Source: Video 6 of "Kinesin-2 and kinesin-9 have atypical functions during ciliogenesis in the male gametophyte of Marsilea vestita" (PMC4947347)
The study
The authors use RNAi in the male gametophyte of the water fern Marsilea vestita to test what one kinesin-2 and two kinesin-9 motor proteins do while spermatids turn into ciliated, motile spermatozoids. Dry microspores are placed in water with double-stranded RNA; untreated gametophytes release 32 corkscrew-shaped spermatozoids, each with about 140 cilia, at about 11 h.

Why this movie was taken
It shows live spermatozoids from gametophytes treated with dsRNA against MvKinesin-9A, to be compared with untreated controls filmed separately. Drops of culture medium were viewed in a shallow coverslip-bottomed dish by differential interference contrast (DIC) microscopy with a monochrome camera. There is no fluorescent marker; grey levels are optical contrast only. Single panel, 640 by 480 pixels, 488 frames. The printed clock runs from 16:57:14.342 to 16:57:33.846, about 19.5 s, or about 0.04 s per frame (the methods state 30 frames per second). The exact age of this sample is not given for the movie; the related figure is at 11 h. No scale bar.

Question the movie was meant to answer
How do spermatozoids move after MvKinesin-9A knockdown?

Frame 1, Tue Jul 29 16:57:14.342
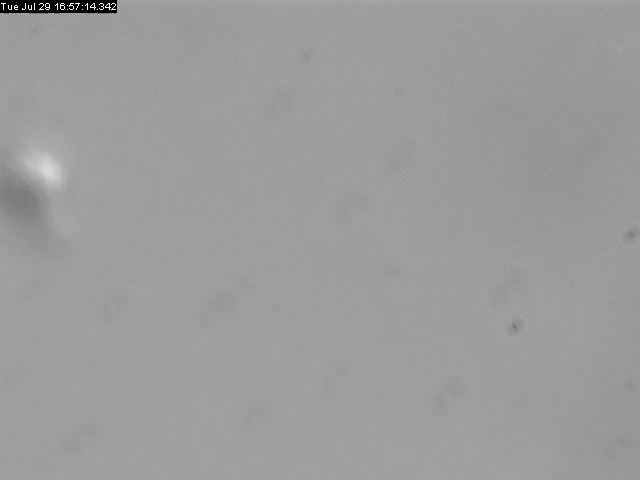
The spermatozoid of *Marsilea* is a cell built for swimming. Its body is coiled around a microtubule ribbon that carries the elongated nucleus, with about 140 cilia anchored by basal bodies along the coil. Those basal bodies arise de novo from a blepharoplast in cells that had no centrioles before. In normal swimming, dynein slides the axonemal doublets past one another, the cilia bend in coordination, and the helical cell is thought to rotate as it advances through the water toward the egg. Kinesin-9 motors could matter after assembly as well as during it: in *Chlamydomonas*, the kinesin-9 KLP1 sits on the central pair and supports normal beating. Knocking down MvKinesin-9A therefore asks whether the spermatozoids still swim, and whether their speed, path or rotation changes.

At this moment no spermatozoid can be identified with confidence, and most of the field is open medium. One large, strongly refractile body lies out of focus at the edge, its paired bright and dark sides being DIC shading. It may be a spermatozoid above or below the focal plane, but no coil or cilia are resolved, so a spore fragment or other debris is also possible. A single frame cannot show motility; displacement or turning in the next frames would.

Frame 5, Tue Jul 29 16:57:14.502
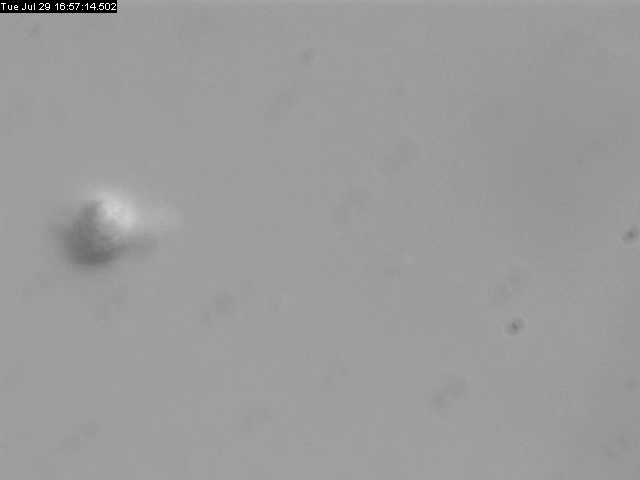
The spermatozoid is swimming, so cilia that form after MvKinesin-9A knockdown can still generate thrust in at least this cell. In 0.16 s the whole body moves inward by a little more than its own width. The refractile body is therefore very probably a motile cell, not inert debris. The small fixed specks do not help to exclude flow, because they sit in the optics and recur in the same places in recordings of other samples; the better sign of self-propulsion is that the cell steers end-first.

The cell turns as it advances. Its narrow, tapered end leads and swings from obliquely forward to nearly side-on across the field, and the path curves the same way. Beating is probably stronger on one side of the coil, or the end may be tracing part of a helical, rolling path; the single view cannot separate these. The tapered end is probably the ciliated coil, with the rounder part the cytoplasm-filled rear: an untreated cell filmed separately has this outline, with a ribbed, ciliated coil as its narrow end. Here neither gyres nor cilia are resolved. Surface texture sharpens as the cell nears focus. Whether this motion is abnormal needs a longer track.

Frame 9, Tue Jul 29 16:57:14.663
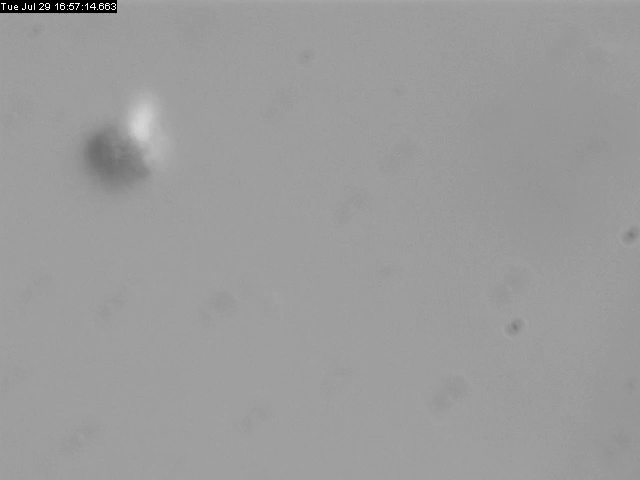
The spermatozoid keeps swimming and turns hard, so its cilia are still producing both thrust and torque after MvKinesin-9A knockdown. The body again covers about its own width in 0.16 s, so propulsion has not visibly faltered. Meanwhile the narrow end swings through roughly 60°, in a continuous sweep with no pause or reversal, and the track bends the same way. The narrow end now lags the turn, pointing some 30–50° to the outer side of the direction of travel for much of the interval.

A cell axis held oblique to its path suggests the propulsive force is off-centre. Helical swimming, with the cell rolling as its axis precesses, would do this, and so would uneven beating along the coil. The changing surface texture fits rolling, but no feature can be followed around the cell, and DIC shading also shifts with orientation. A longer track that winds regularly would favour a helix; persistent circling or tumbling would favour unbalanced beating. Neither is yet evidence of a knockdown defect.

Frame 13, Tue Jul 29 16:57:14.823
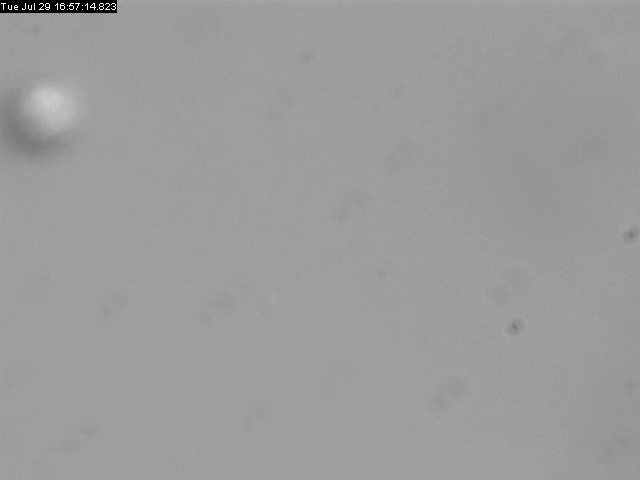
The spermatozoid is still swimming, and its turn now has a component through the depth of the medium, so the cilia are driving a three-dimensional reorientation. The tapered profile shortens into a nearly round outline, as expected if the long axis tips toward or away from the viewer. Before that, the bright ridge swings from upright to almost crosswise, in the same sense as the bending track, though DIC shading contributes to how this looks.

The cell again covers about its own width in 0.16 s, but unevenly: in-plane speed rises by roughly half from the first half to the second as the track straightens toward the field edge. Ciliary thrust may have risen, or more of a steady motion may now lie in the image plane. Softening surface detail fits a change of depth.

A purely flat circle becomes less likely, but helical rolling and unbalanced tumbling both remain possible. The knockdown has not abolished propulsion here; whether it alters steering is unresolved.

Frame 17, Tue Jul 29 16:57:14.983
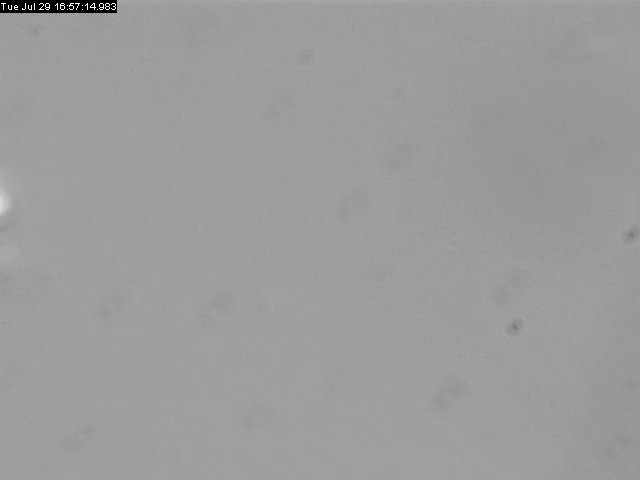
The spermatozoid keeps swimming, and its path bends again: it first moves outward toward the field edge, then runs almost parallel to it. The straighter stretch in the last note was therefore brief. The visible part of the cell advances in each step, by more than a body width in total, so ciliary thrust is sustained after MvKinesin-9A knockdown, with a persistent turning component.

This bend almost closes a loop. At 0.64 s after it was first seen, the cell shows the same arrangement, a bright spot with a faint patch beyond it, less than one body width from its first position. It has turned in one rotational sense throughout. Orientation, depth and position therefore nearly repeat together, as expected if the coil's force steers the cell round once per cycle.

Most of the body is now outside the field, so the apparent slowing at the end is not reliable, and rolling cannot be judged. The patch is probably the tapered, coil-bearing end, but no cilia are resolved. A wide helix and circling caused by unbalanced beating both still fit a single loop.

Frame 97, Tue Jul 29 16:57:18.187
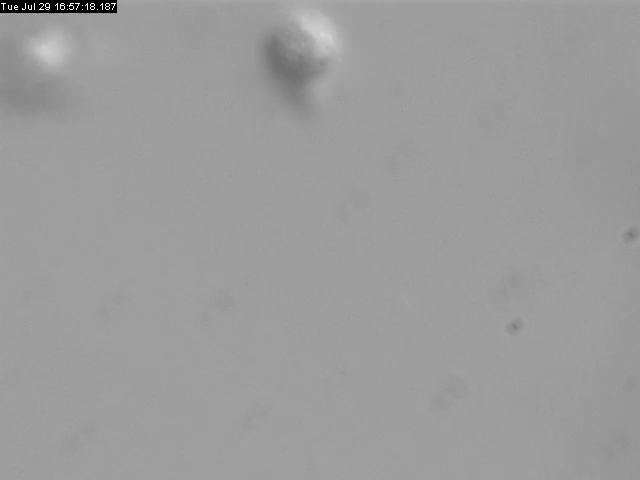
The spermatozoid now in focus swims in repeated loops, so its cilia are still producing rhythmic thrust and torque after MvKinesin-9A knockdown. It is almost certainly the first cell: it comes back into the field at once, and apart from brief excursions past the edge it can be followed through about five loops in 3.2 s, each lasting about 0.65 s and all in the same rotational sense. In the last one it sweeps round an arc roughly two body widths across, blurs on the far side, partly leaves the field, then returns a little over one body width from its starting point. Its surface detail is again sharp and the tapered end points much as before, so orientation and depth both repeat approximately once per loop.

The loops drift steadily across the field by roughly one body width each, a small fraction of the distance swum. Such regularity rules out random tumbling and fits a tilted, drifting circle or a wide helix seen obliquely. An off-centre ciliary force on the coil, normal or uneven, could produce it.

A second, out-of-focus swimmer sweeps through part-way along and another or the same one appears again at the edge, while the first cell is in view, so at least two cells are swimming.

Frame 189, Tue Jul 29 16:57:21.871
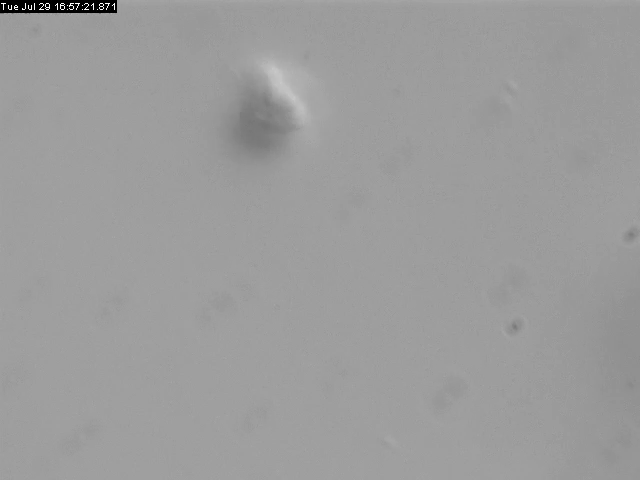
The spermatozoids remain vigorous swimmers almost 4 s later, so cilia formed after MvKinesin-9A knockdown sustain thrust and show no sign of tiring. The looping cell of the last note goes on circling for about 2.4 s, beside a second swimmer near the edge, before both leave. A defocused swimmer then comes and goes at the opposite side, and within about 0.2 s of its exit a sharper cell enters from across the field, too soon for it to be that defocused one.

This cell first covers more than one body width in 0.08 s, then slows in-plane to roughly a quarter of that speed while turning, and speeds up as it heads back toward the edge. Its tapered end leads through the turn, swinging continuously from obliquely forward into the field to near the entry side, through more than 90°. The body defocuses mid-turn, so some of the slowing is probably motion in depth rather than weaker beating. A faint fringe then appears beside the tapered end, perhaps out-of-focus coil or cilia, but individual cilia are unresolved.

The turn is tighter than the earlier loop but in the same rotational sense. Strong turning thus recurs; the incomplete arc still cannot separate a tilted helix from uneven ciliary beating.

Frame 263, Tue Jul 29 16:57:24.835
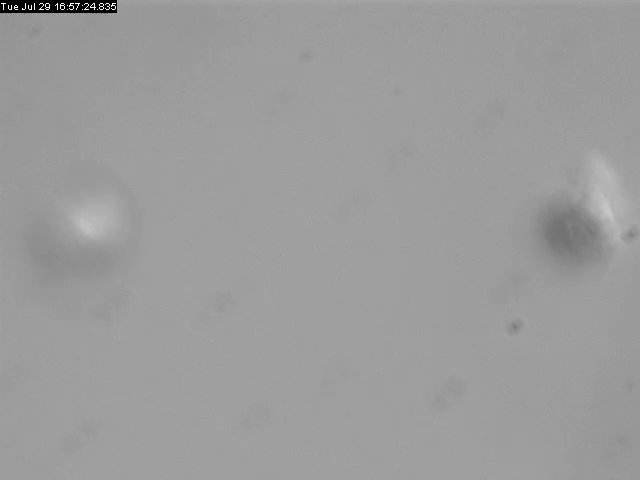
Two spermatozoids now loop at the same time, so repetitive circling persists after MvKinesin-9A knockdown and is not confined to one cell. The better-focused one is the cell that entered in the last note: it never leaves the field and has made four to five loops since, all in one sense. The last is an oval about two by three body widths, closed in 0.64 s, close to the period of the earlier loops. The cell still covers nearly a body width every 0.08 s, so its cilia keep delivering strong thrust, and it ends that loop only about a quarter body width from its start, with its tapered edge pointing as before.

The loops are not always so nearly closed: over the whole interval they have carried the cell about four body widths across the field, with one loop advancing far more than the others. The motion is therefore circling with variable drift, only a small part of the distance swum becoming progress in the plane.

The defocused cell, newly arrived from the edge, traces a smaller, slower arc in the same rotational sense, not quite closed, with similar blur throughout. At moments the two travel in opposite directions, which excludes carriage by a uniform flow. The shared sense probably reflects the handedness of the coil and its ciliary beat, or drag from a nearby surface.

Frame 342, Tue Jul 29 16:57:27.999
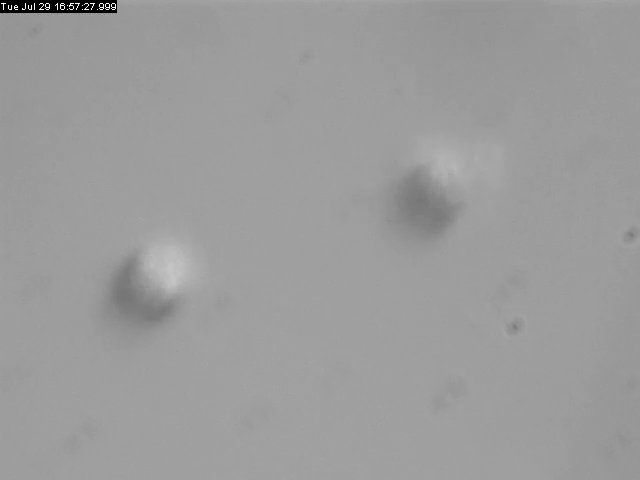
At least three spermatozoids are now swimming, and they all curve in the same rotational sense, so sustained circling after MvKinesin-9A knockdown recurs across cells. One closes a loop about two body widths across in 0.64 s, the same period as the earlier loops, and ends almost where it started. A second bends through well over 90° without closing its loop and gains about two body widths, so nearly closed circling does not describe every cell or interval. A third arcs briefly at the edge and leaves.

The second cell's narrow projection stands clear of the rounded body and swings with the path, pointing roughly ahead through much of the turn. The first cell's narrow end also points forward on the return half of its loop. This strengthens the idea that the tapered end leads, probably as the ciliated coil pulling a cytoplasm-filled rear, though individual cilia remain unresolved.

The shared handedness fits coil geometry, a consistent bias in the beat, or surface drag. The swimmers pass about one and a half body widths apart, so flow between them could also affect steering. The untreated control is still needed.

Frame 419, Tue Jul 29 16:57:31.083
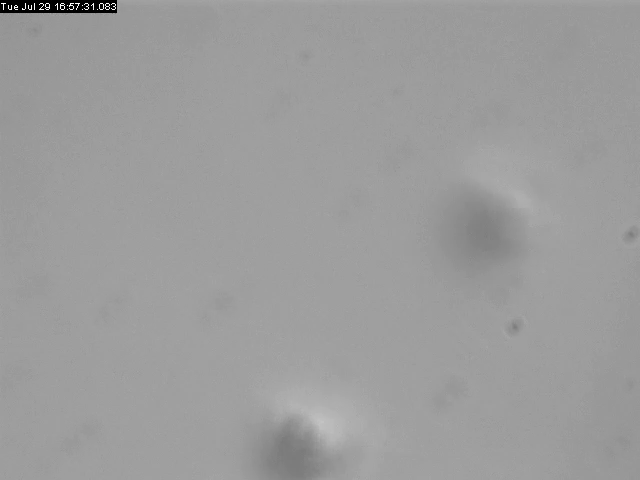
The spermatozoids go on swimming in tight curves about 17 s into the recording, so their cilia stay active after MvKinesin-9A knockdown and still produce a consistent turning force. Two cells curve in the same rotational sense. In 0.64 s one sweeps an oval about two by three body widths and ends about one body width from its start. The sharper cell covers only about half a body width per 0.08 s, slower than its neighbour, and makes an open arc ending well away from its start. A third appears briefly at the edge.

The tapered end points ahead in parts of both turns, and late in the sharper cell's arc a fine fringe extends from it. This may be the anterior coil or its cilia, but no beat is resolved. The defocusing loop implies some motion in depth, so these are not purely flat circles. An asymmetric ciliary force still explains the turning best; whether knockdown caused it depends on the control.

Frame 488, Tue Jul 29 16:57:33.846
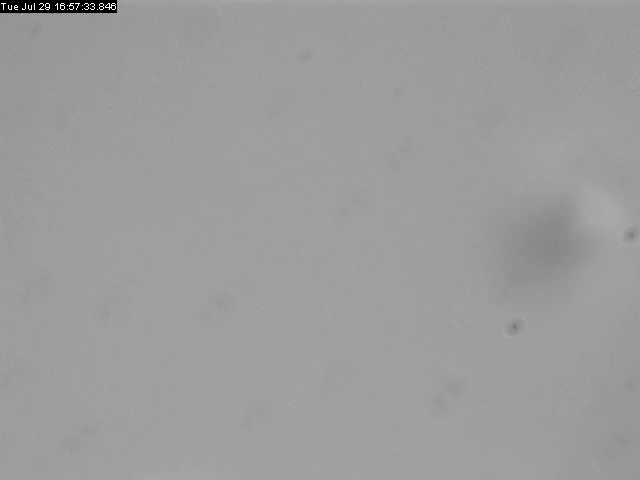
The spermatozoids are still swimming in turns as the recording ends, so cilia formed after MvKinesin-9A knockdown keep generating thrust and torque for nearly 20 s. Two cells turn in the same rotational sense. The defocused one completes a loop about one and a half by two body widths in 0.64 s and ends about half a body width from its start. The sharper one slows in-plane and slips past the field edge, so its turn cannot be followed to completion.

The looping cell moves fastest along the two long sides and slowest at the ends. It almost fades from view on one long side, then partly regains contrast. A circle or helical turn tilted through the depth would do this without any pause in beating, which argues against flat circling.

Propulsion therefore survives, with strong turning and little net in-plane progress in several loops. An untreated cell filmed separately instead spins almost in place, its coil held in nearly the same direction and its body staying within a fraction of its width over a comparable time. The wide loops thus differ from that control. Loss of MvKinesin-9A, perhaps through uneven beating, is a plausible cause, but one control cell, possibly touching the coverslip, cannot prove it.

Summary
The *Marsilea* spermatozoid swims using many cilia anchored along a coiled body; beating along this asymmetric coil generates both thrust and torque. After MvKinesin-9A knockdown, the spermatozoids that cross the field remain motile throughout the recording. From 16:57:14.342 to 14.983, one cell enters, turns hard, tips through depth and almost closes its first loop at the field edge. It returns at once and, apart from brief excursions past the edge, can be followed to 18.187 through about five more loops of about 0.65 s each, drifting roughly one body width per loop. It then loops on until about 20.6. The cell that enters near 21.4 stays in the field through 24.835, making about 4.5 loops; its net displacement is about 15% of the distance it swims. At 24.835 and 27.999, two or more cells curve together in the same rotational sense, some almost closing their loops and others advancing. Between about 27.5 and 30.7, the kymograph shows repeated crossings roughly every 0.6 s, supporting a recurring loop, although it cannot establish cell identity. Tight turning continues at 31.083 and 33.846, with large focus changes that indicate motion through depth. Ciliary propulsion therefore persists, but much of it goes into turning. Individual cilia and their beat are not resolved. The fixed specks lie in the optics and say nothing about flow; cells travelling in opposite directions at once show that a uniform flow is not carrying them.

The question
After MvKinesin-9A knockdown, the observed spermatozoids swim vigorously in tight, repeated curves, with little net progress within the image plane. The sequences ending at 18.187, 24.835, 27.999 and 33.846 show this best; those at 27.999 and 31.083 also include open arcs, so not every path closes. This differs from the untreated cell filmed separately, which spins nearly in place: over about 0.64 s it stays within about a quarter of a body width, whereas a tracked knockdown cell spans more than two and a half, and over 15 s the control drifts only one to one and a half body widths. The defect is therefore not loss of motility but wide circling in place of spinning on the spot. The comparison rests on one untreated cell, whose contact with the coverslip cannot be excluded, and few knockdown cells. It does not show how many cells failed to swim or emerge, how strong the knockdown was, or whether the loops are circles or steeply tilted helices.

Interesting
1. Knockdown loops share a rotational sense and a period of about 0.6–0.7 s, close to the roughly 0.7 s cycle at which the untreated cell's appearance repeats as it spins. The rhythm may therefore be kept while its radius grows, as if the turning force were no longer balanced about the cell axis. In mice, sperm lacking KIF9 have an asymmetric waveform and swim in circles (PMC7136151), which makes uneven beating a reasonable guess here. I am fairly sure of the recurrence, less sure of the cause; coil handedness and coverslip drag also remain possible. Tracking control and knockdown cells in three dimensions, near and far from the surface, would separate these.

2. The tapered end often leads or points to the outer side of the turn, with a rounded, textured body behind it. The untreated cell resolves the same outline into a ribbed, ciliated coil and a rounded cytoplasmic mass. Both carry that mass, so its drag alone is unlikely to explain the circling. My confidence is good for the polarity and low for any drag effect. Comparing cells with large and small cytoplasmic bodies would test it.

3. Cells slow in-plane and defocus during some turns. This probably reflects tilt through depth, but intermittent or uneven beating could contribute. My confidence is moderate. High-speed imaging of cilia combined with volumetric tracking would distinguish them; electron microscopy could test for axonemal or basal-body defects.

